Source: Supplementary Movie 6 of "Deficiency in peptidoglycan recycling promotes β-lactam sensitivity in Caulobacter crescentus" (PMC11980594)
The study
The authors delete or overexpress genes for making and recycling cell wall fragments in the bacterium Caulobacter crescentus, and test how the cells grow, divide and respond to β-lactam antibiotics, which target cell wall synthesis. SdpA is a soluble lytic transglycosylase, an enzyme that cuts the peptidoglycan cell wall.

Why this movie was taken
It belongs to a set of six comparing wild-type cells (CB15N) and cells lacking sdpA in three β-lactams: ampicillin, cephalexin and mecillinam. This one shows the ΔsdpA strain (RP47) in mecillinam, 15 µg/ml. Cells were grown in PYE medium for 2 h, placed on a PYE agarose pad containing the drug, and imaged at 30°C for up to 12 h. Single panel, grey transmitted light, apparently DIC; no fluorescent marker is described. The frame interval is not given, and no clock or scale bar is visible in the frames supplied. Many frames in the file are repeats.

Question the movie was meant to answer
How do cells lacking sdpA behave over time, in growth, division and shape, in the presence of mecillinam?

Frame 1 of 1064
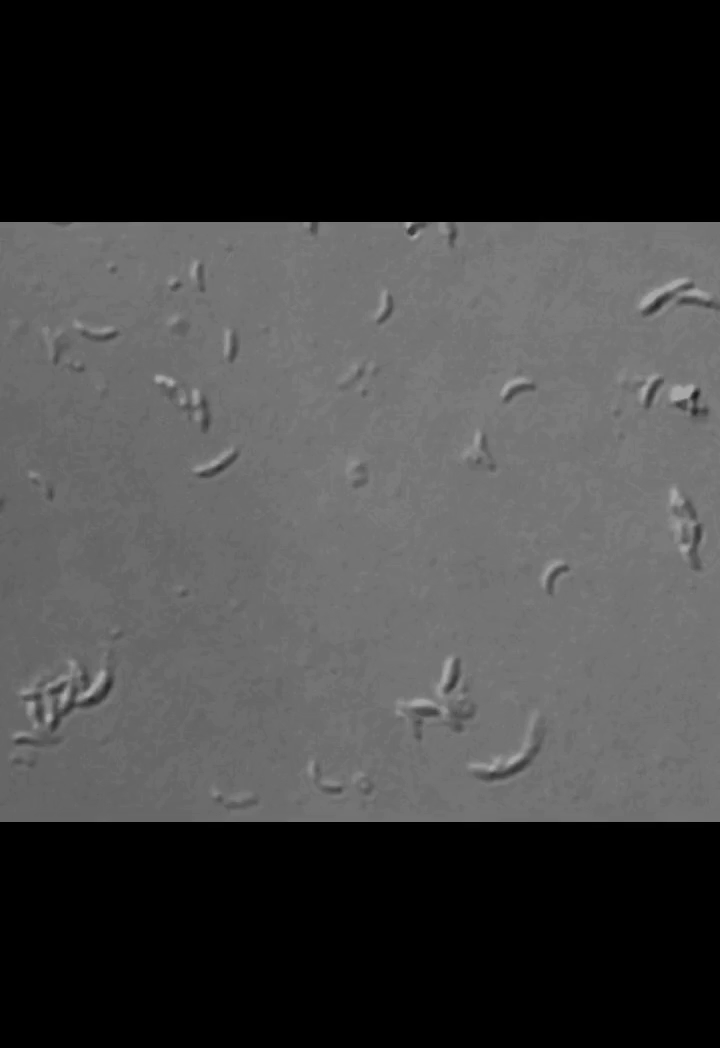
These are *Caulobacter crescentus* cells lacking SdpA, at the start of the recording on mecillinam. Caulobacter normally keeps a crescent shape because crescentin filaments bias wall growth along one side, and it divides asymmetrically into a stalked cell and a motile swarmer. To elongate, synthases must insert new peptidoglycan while hydrolases cut old strands. SdpA is one of the cutters: lytic transglycosylases cleave glycan chains and release anhydro-muropeptides, which the cell can import and recycle into new precursors. Mecillinam mainly inhibits PBP2, the transpeptidase of the MreB-guided elongation machinery, and in other work this widens Caulobacter (PMC8429850). The experiment asks whether cells missing SdpA can still grow, divide and hold their shape under this block.

Most isolated cells are short, smooth crescents of even width, so the drug has not yet visibly disturbed their shape. One extended, strongly curved cell already differs: it is about one and a half times as wide as the crescents and carries a small bump on its inner curve. It may be a predivisional or late-dividing cell whose wall is already weak at one spot, but one frame cannot tell a bleb from a short cell lying against it. Other cells lie in clusters, perhaps joined by holdfasts. Several faint, irregular bodies could be dead cells or debris, but one frame cannot show whether any lysed, or whether mecillinam was responsible.

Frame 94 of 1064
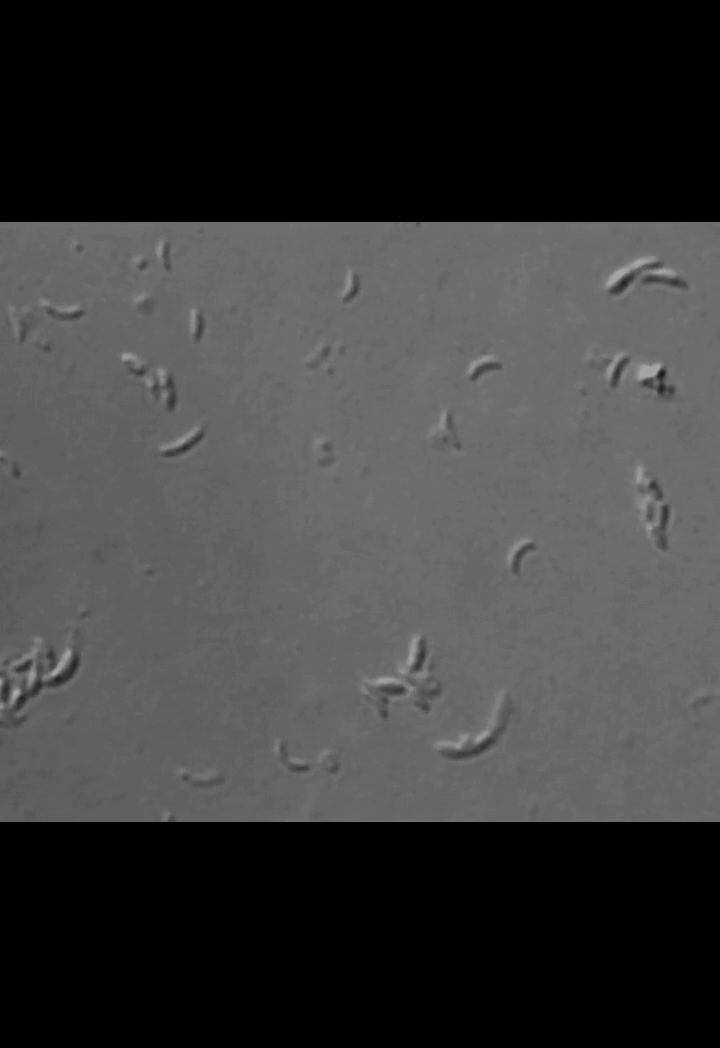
The isolated ΔsdpA crescents show no resolvable growth, division or lysis over this interval; length, width and curvature stay the same. All the cells move together, so this is drift of the field rather than swarmer motility.

The long, wide, curved cell is where the wall begins to give way. The bump on its inner curve becomes slightly larger and stands out more, while the rest of the cell neither splits nor gains a clear constriction. A bulge that grows at one fixed spot is what turgor would produce where old wall is cut faster than it is replaced, which PBP2 block could cause; a small cell attached there remains possible.

A lack of bulging in the crescents does not mean PBP2 is still active in them. The existing sacculus holds the shape a cell already has, so blocking PBP2 should show mainly once growth adds misplaced wall or cutting weakens the old one. They may be in a lag on the pad, slowed by the drug, or inactive; the interval holds only about six new recorded moments, so these cannot be separated.

The faint, irregular bodies also stay as they were, which fits cells already dead or debris present from the start.

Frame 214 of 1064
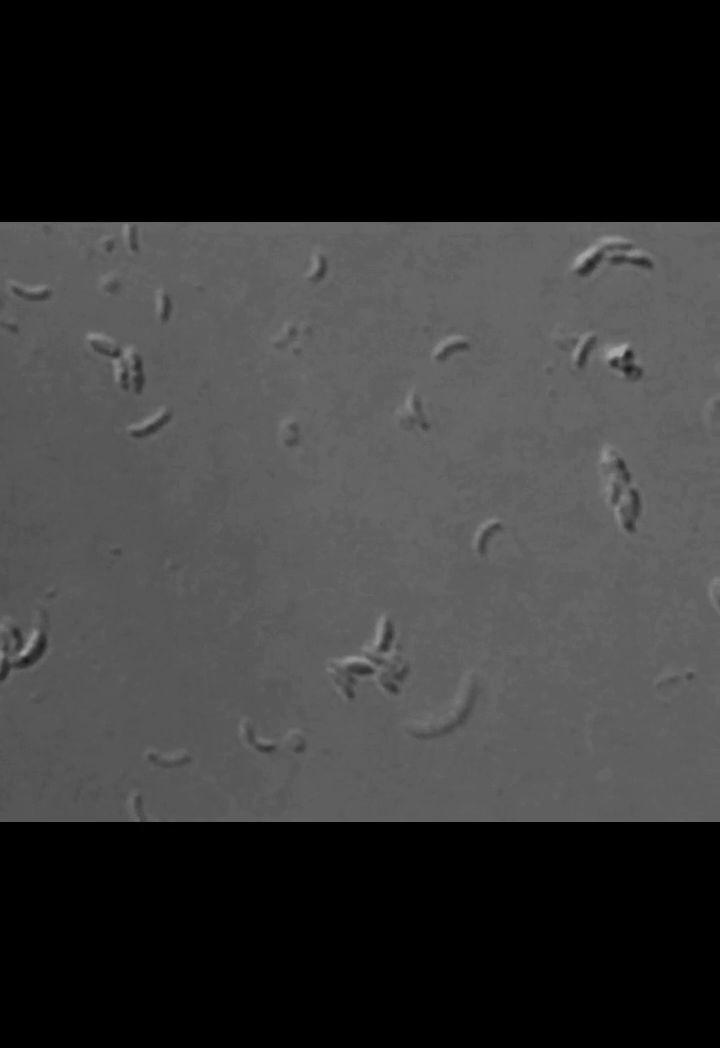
The long, strongly curved ΔsdpA cell bulges and then lyses. The bump on its inner curve enlarges over several recorded moments into a rounded hump, and then, in a single recording step around frame 152, the whole cell loses most of its contrast while the crescents around it stay sharp. In transmitted light this contrast comes largely from dense cytoplasm, so its loss means the contents leaked out. The order, a growing local bulge followed by sudden loss, fits turgor pushing membrane through a weak spot in the wall until it burst. The pale ghost keeps the cell's length, curve and width, so much of the sacculus survives and the wall failed locally. Blocking PBP2 could create such a spot if other hydrolases keep cutting; SdpA itself is absent, so it cannot be the cutter.

Clustered cells are growing meanwhile. The small cluster of a few cells covers roughly a quarter more area by the end, and in the pair of long cells one bends sharply at a hinge, as dividing or elongating Caulobacter often does. The isolated crescents show no growth, division or widening. One lysis in an unusually long cell cannot be pinned on mecillinam or the deletion.

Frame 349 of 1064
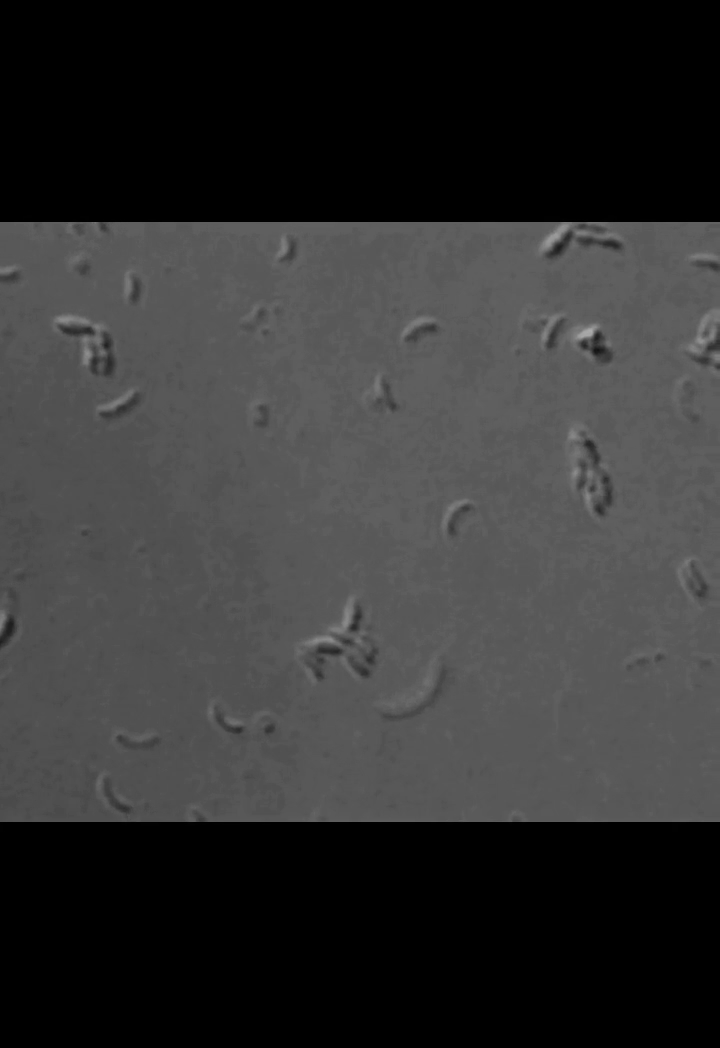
The clustered ΔsdpA cells enlarge in this interval while the isolated crescents do not. The elongated clump covers about 15% more area, mostly by getting wider, and dark spots and furrows appear in it where there were few. In the small cluster the outer cell lengthens and swings relative to its neighbours, and in the branched cluster beside the ghost a further cell body emerges between two others. Cells packed together that add wall must push one another aside, so growth explains these shifts better than passive settling. The clump grows more in width than in length, which would fit elongation without proper PBP2 guidance, but side-by-side packing of new cells would look the same. In the pair of long cells one cell shows a waist, a possible constriction that does not separate.

The crescents keep their length, width and curvature, so they are lagging, arrested or dead. Cells newly visible at the edges drifted in and are not daughters.

The lysed cell's ghost keeps its long curve. Without turgor something stiff must still hold that shape, most likely the remaining sacculus, so other hydrolases have not broadly digested it. No further lysis is clear.

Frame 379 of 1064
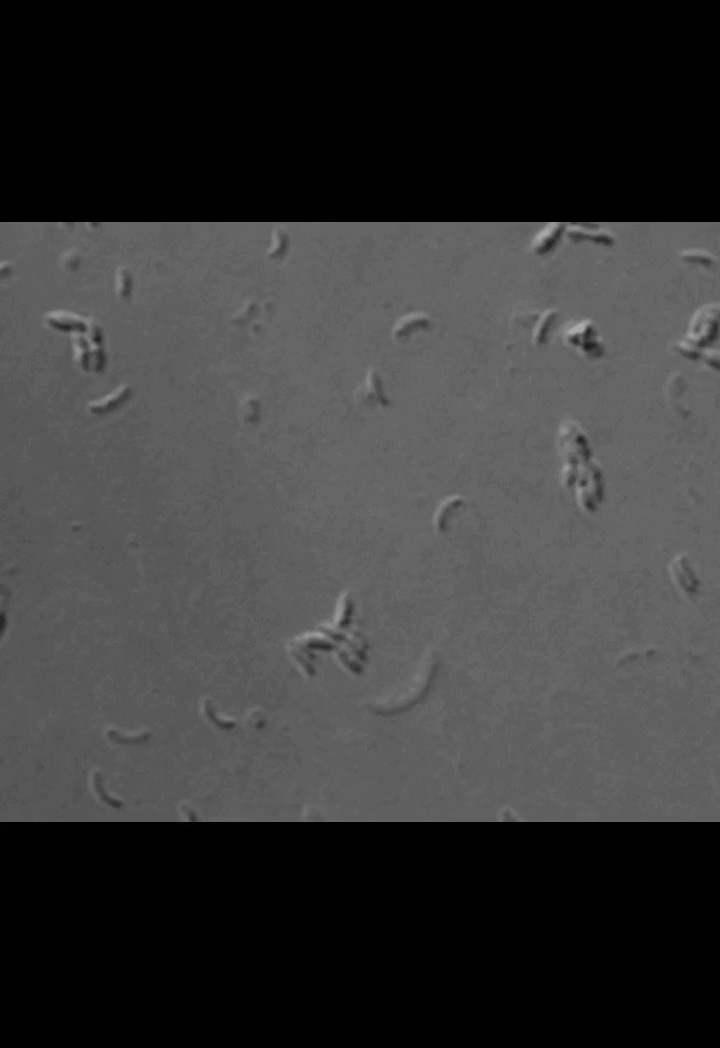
The isolated ΔsdpA crescents still show no resolvable growth, division, widening or new lysis. Their unchanged curves mean the existing sacculus still holds the shape. This says little about how well they tolerate the drug, because repeated frames leave only about three distinct moments here.

The elongated clump becomes a little patchier in its upper part: a fairly continuous dark band along one side breaks into separate spots and stays that way. Since the clump has been gaining area, the simplest reading is that more cell boundaries and poles now cross its edge as the packed cells grow and shift. Condensing cytoplasm or small blebs could look similar, but nothing fades as the long cell did, so I would not call it lysis. Any growth within so few moments is too small to separate from a slight change of focus.

The lysed cell's ghost keeps its long curve, so whatever wall remains is not being visibly dismantled.

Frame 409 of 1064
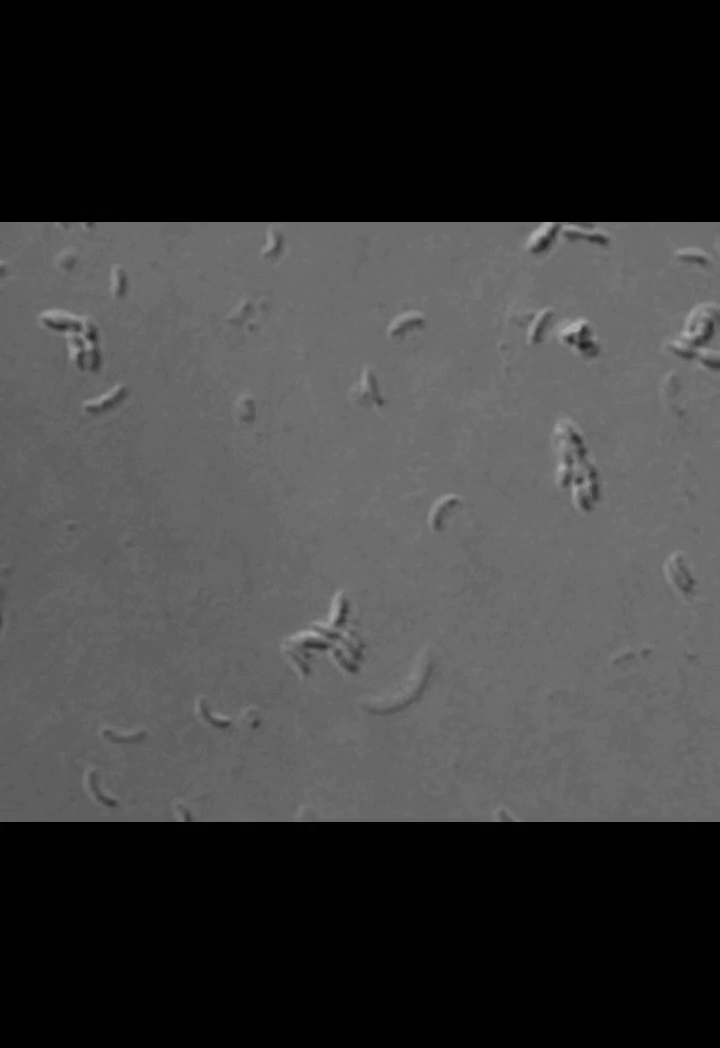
The isolated ΔsdpA crescents still hold their length, width and curvature, with no resolvable division, bulging or new lysis. Only about three distinct moments fall in this interval, so their stability is again weak evidence of tolerance to mecillinam.

The elongated clump goes on widening and dividing into more visible parts. Its area rises by several per cent, more than that of the crescents, and the dark edge of its lower part becomes beaded, much as the upper part did earlier. The branched cluster also looks fuller. Beading that spreads while the clump gains area fits growing, tightly packed cells whose poles and shoulders come to lie along the edge. Cells rounding up because PBP2 no longer guides wall insertion would add to it; single cells cannot be outlined well enough to tell. Cytoplasmic condensation alone would not enlarge the clump.

The lysed cell's ghost keeps its curve, so its remaining wall persists.

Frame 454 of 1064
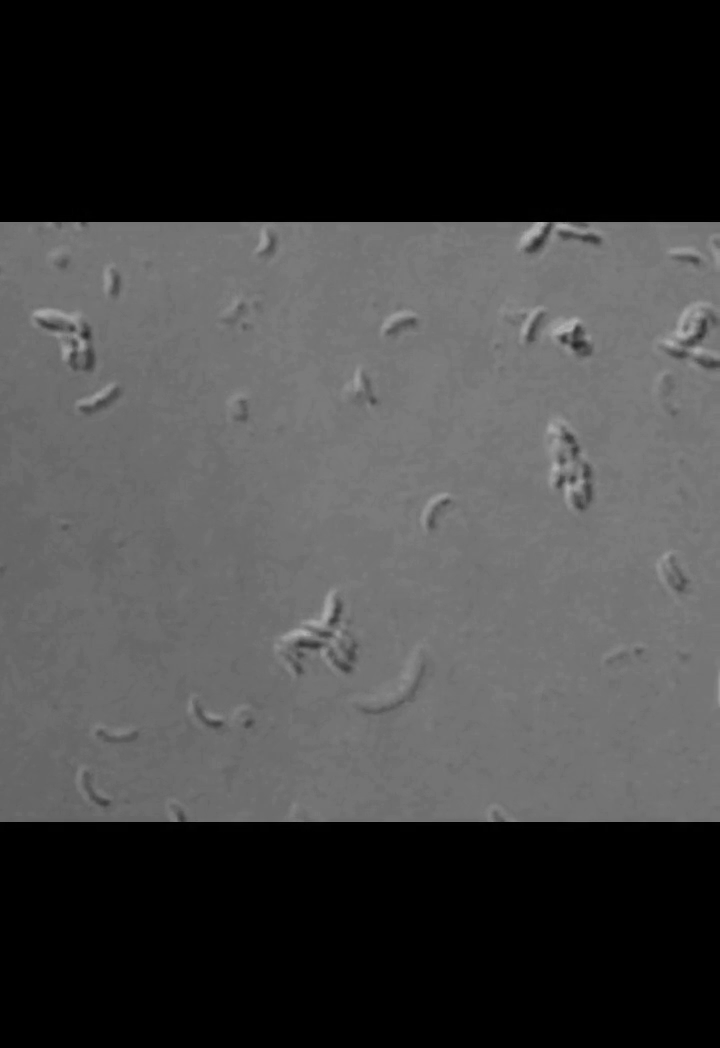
The isolated ΔsdpA crescents still show no resolvable growth, division, widening or lysis, so their existing sacculi hold length and curvature under mecillinam. Cells that are barely inserting new wall would have little chance to misplace it, which may explain the absence of bulges in them.

The clustered cells keep reorganising. In the elongated clump the lower end becomes blunter and rounder as the beads along its edge merge into broader lobes, and the small cluster gains a little area. This is the pattern expected if the cells inside are still adding mass and pushing into one another, perhaps wider than normal. The change is small over these few moments, and a shift in depth between overlapping cells could contribute. Nothing in the clump fades suddenly as the lysed cell did.

That cell's ghost keeps its long curve, again with no sign that its remaining wall is being broadly digested.

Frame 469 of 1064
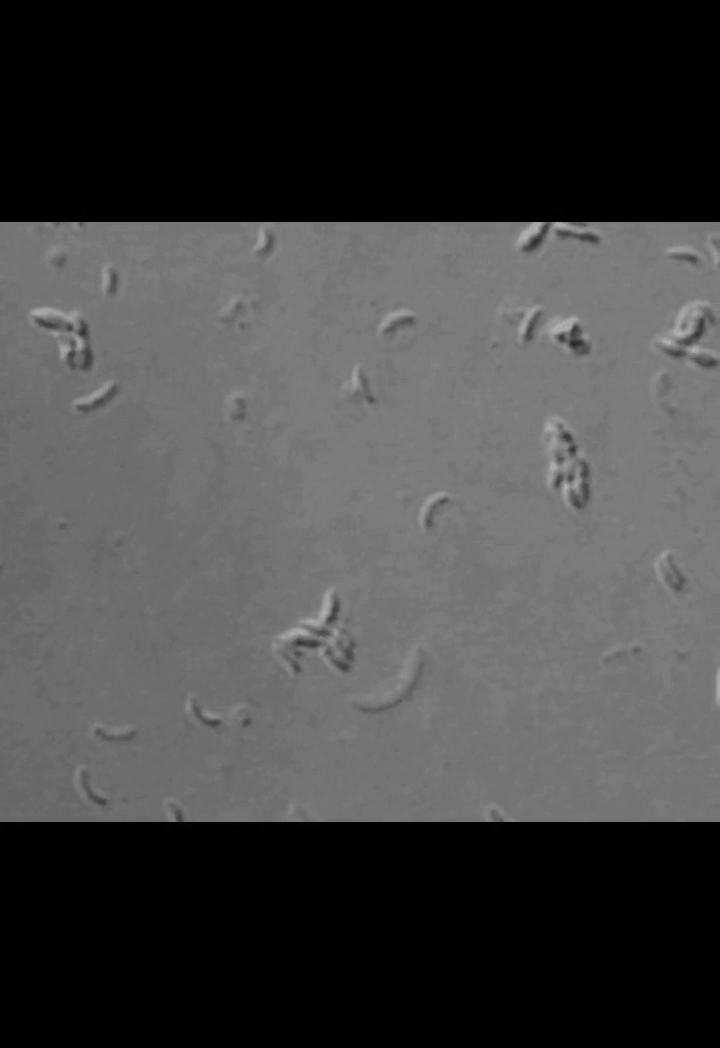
The ΔsdpA cells do not resolvably change here, because the interval holds only about one new recorded moment. The isolated crescents keep their length and curvature, which shows that their walls persist but not that turgor does. The elongated clump keeps its widened outline and lobes; so short a stretch cannot show whether its growth has slowed.

The lysed cell's ghost also keeps its long curve, so its remaining wall is still not visibly collapsing.

One feature I have not discussed is the tightly curled body in the cluster at the edge of the field. It could be one long cell that kept growing along its natural curve without dividing, or several cells packed together. Its form barely changes here, so it shows no active elongation and cannot be tied to mecillinam or to loss of SdpA.

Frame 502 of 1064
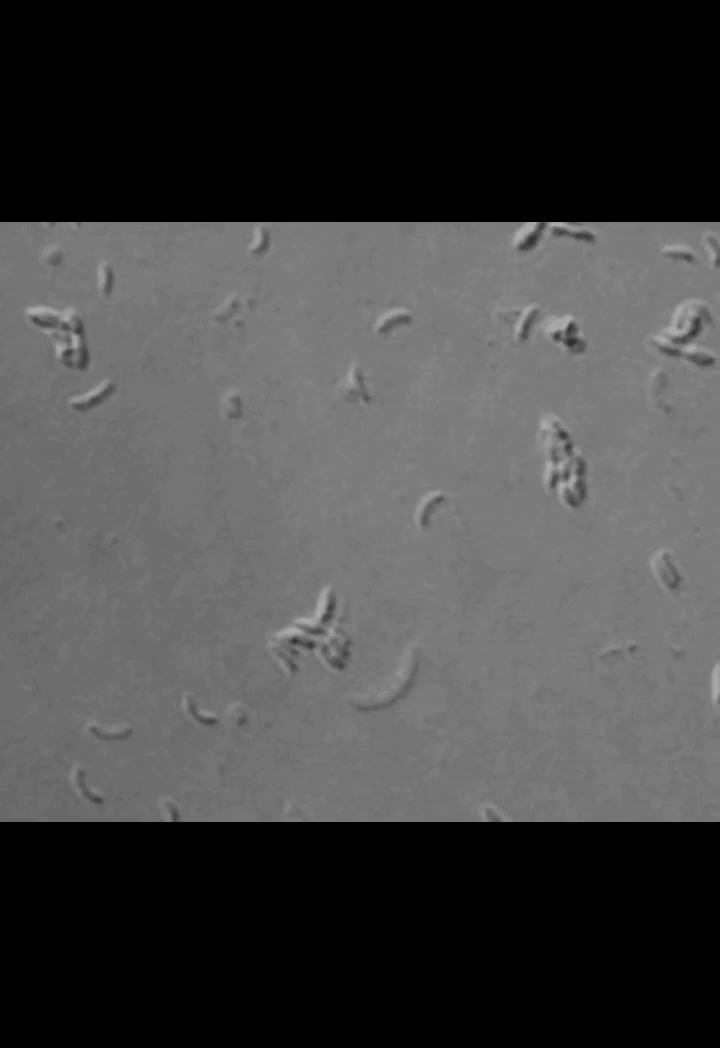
The isolated ΔsdpA crescents remain static, and the elongated clump changes little over these few moments. In the branched cluster, the horizontal cell's continuous dark flank splits into two separate beads. That could be a cell beginning to divide, a neighbour growing across it, or cytoplasm pulling apart; no gap opens, so I would not call it a division. The lysed cell's ghost holds its curve, so there is still no sign of its remaining wall being dismantled.

Beside the curled body, two spindle-shaped bodies meet end to end at a narrow waist. They could be one predivisional cell or two touching cells. If they are one cell, its constriction neither deepens nor separates here. Septal wall synthesis depends mainly on PBP3 (FtsI), not mecillinam's main target PBP2, so a stalled division would more likely reflect a general halt in growth or viability than direct block of the septal enzyme. The short time span also allows slow division.

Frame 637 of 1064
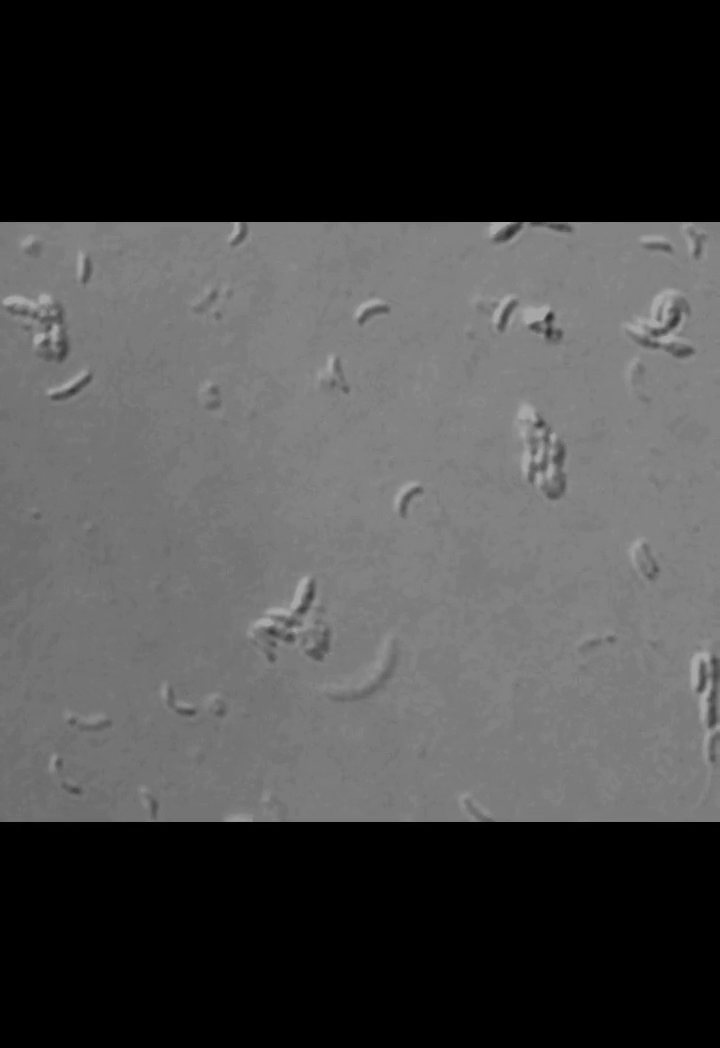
The clustered ΔsdpA cells keep changing form. In the elongated clump the small dark spots give way to larger, smoother lobes, the lower end becomes rounder, and the area rises by roughly 7%. Broad lobes in a clump that still gains area fit cells widening as PBP2 block loosens control of shape, though poles of closely packed cells would also look lobed. The small cluster likewise gains rounded bodies at its inner end before it drifts toward the edge. At the curled cluster, the joined spindles keep their waist, but the edge of one begins to fray.

The isolated crescents do not grow, divide or widen. Some seem to lose contrast near mid-cell as focus sharpens. In this kind of contrast a stretch of cell lying along the shear direction goes pale, so this is not evidence of cytoplasm retracting or of a constriction.

The ghost keeps its curve. A group drifting in includes a cell with a thin tail, probably a polar stalk already formed elsewhere.

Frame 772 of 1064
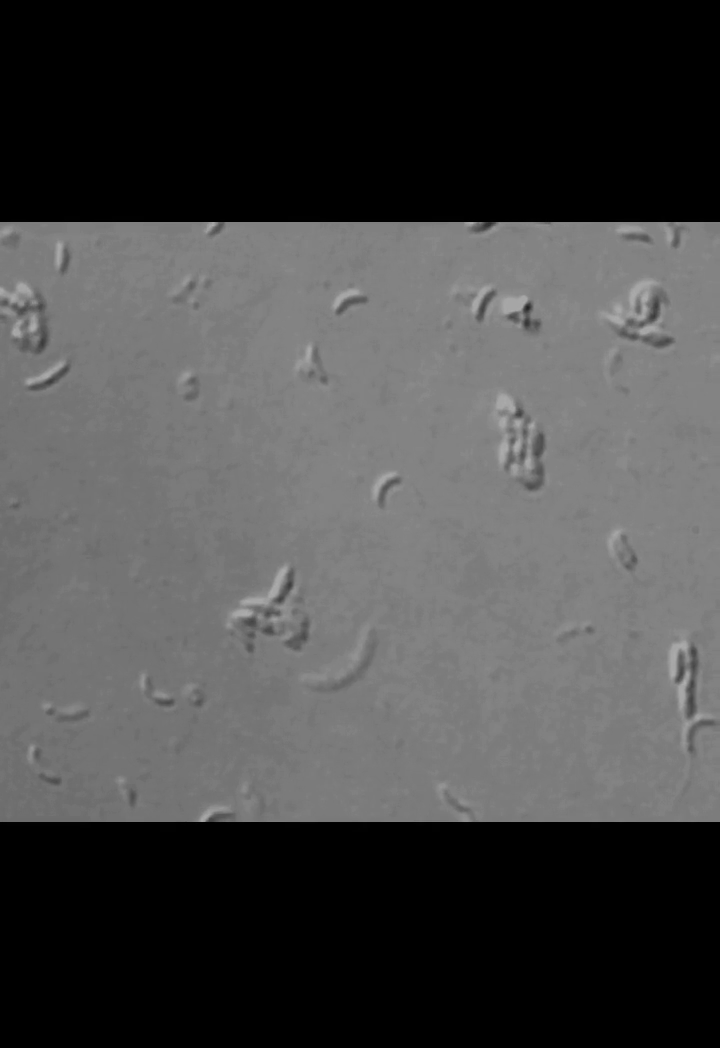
The clustered ΔsdpA cells change slowly, with no clear division and no abrupt lysis. The elongated clump gains a little more area, about 6%, and keeps its lobes, so its growth continues but is slower than earlier. At the curled cluster, one of the joined spindles frays: a second pale lobe separates from its side, while its partner stays dense and smooth. The lobe could be a small bleb, a daughter or neighbour pushed out of the plane, or the first sign of damage. Their waist does not visibly deepen. Inside the curled body the contours become patchier without lengthening, perhaps from cells shifting over one another.

The isolated crescents keep their length and outline. Those with pale middles stay as they were, as expected from their orientation rather than from leakage.

The incoming group now shows the thin tail extending from one end of a curved cell, supporting a polar stalk. It was already present, so it is not evidence of stalk growth in mecillinam. The ghost still holds its curve.

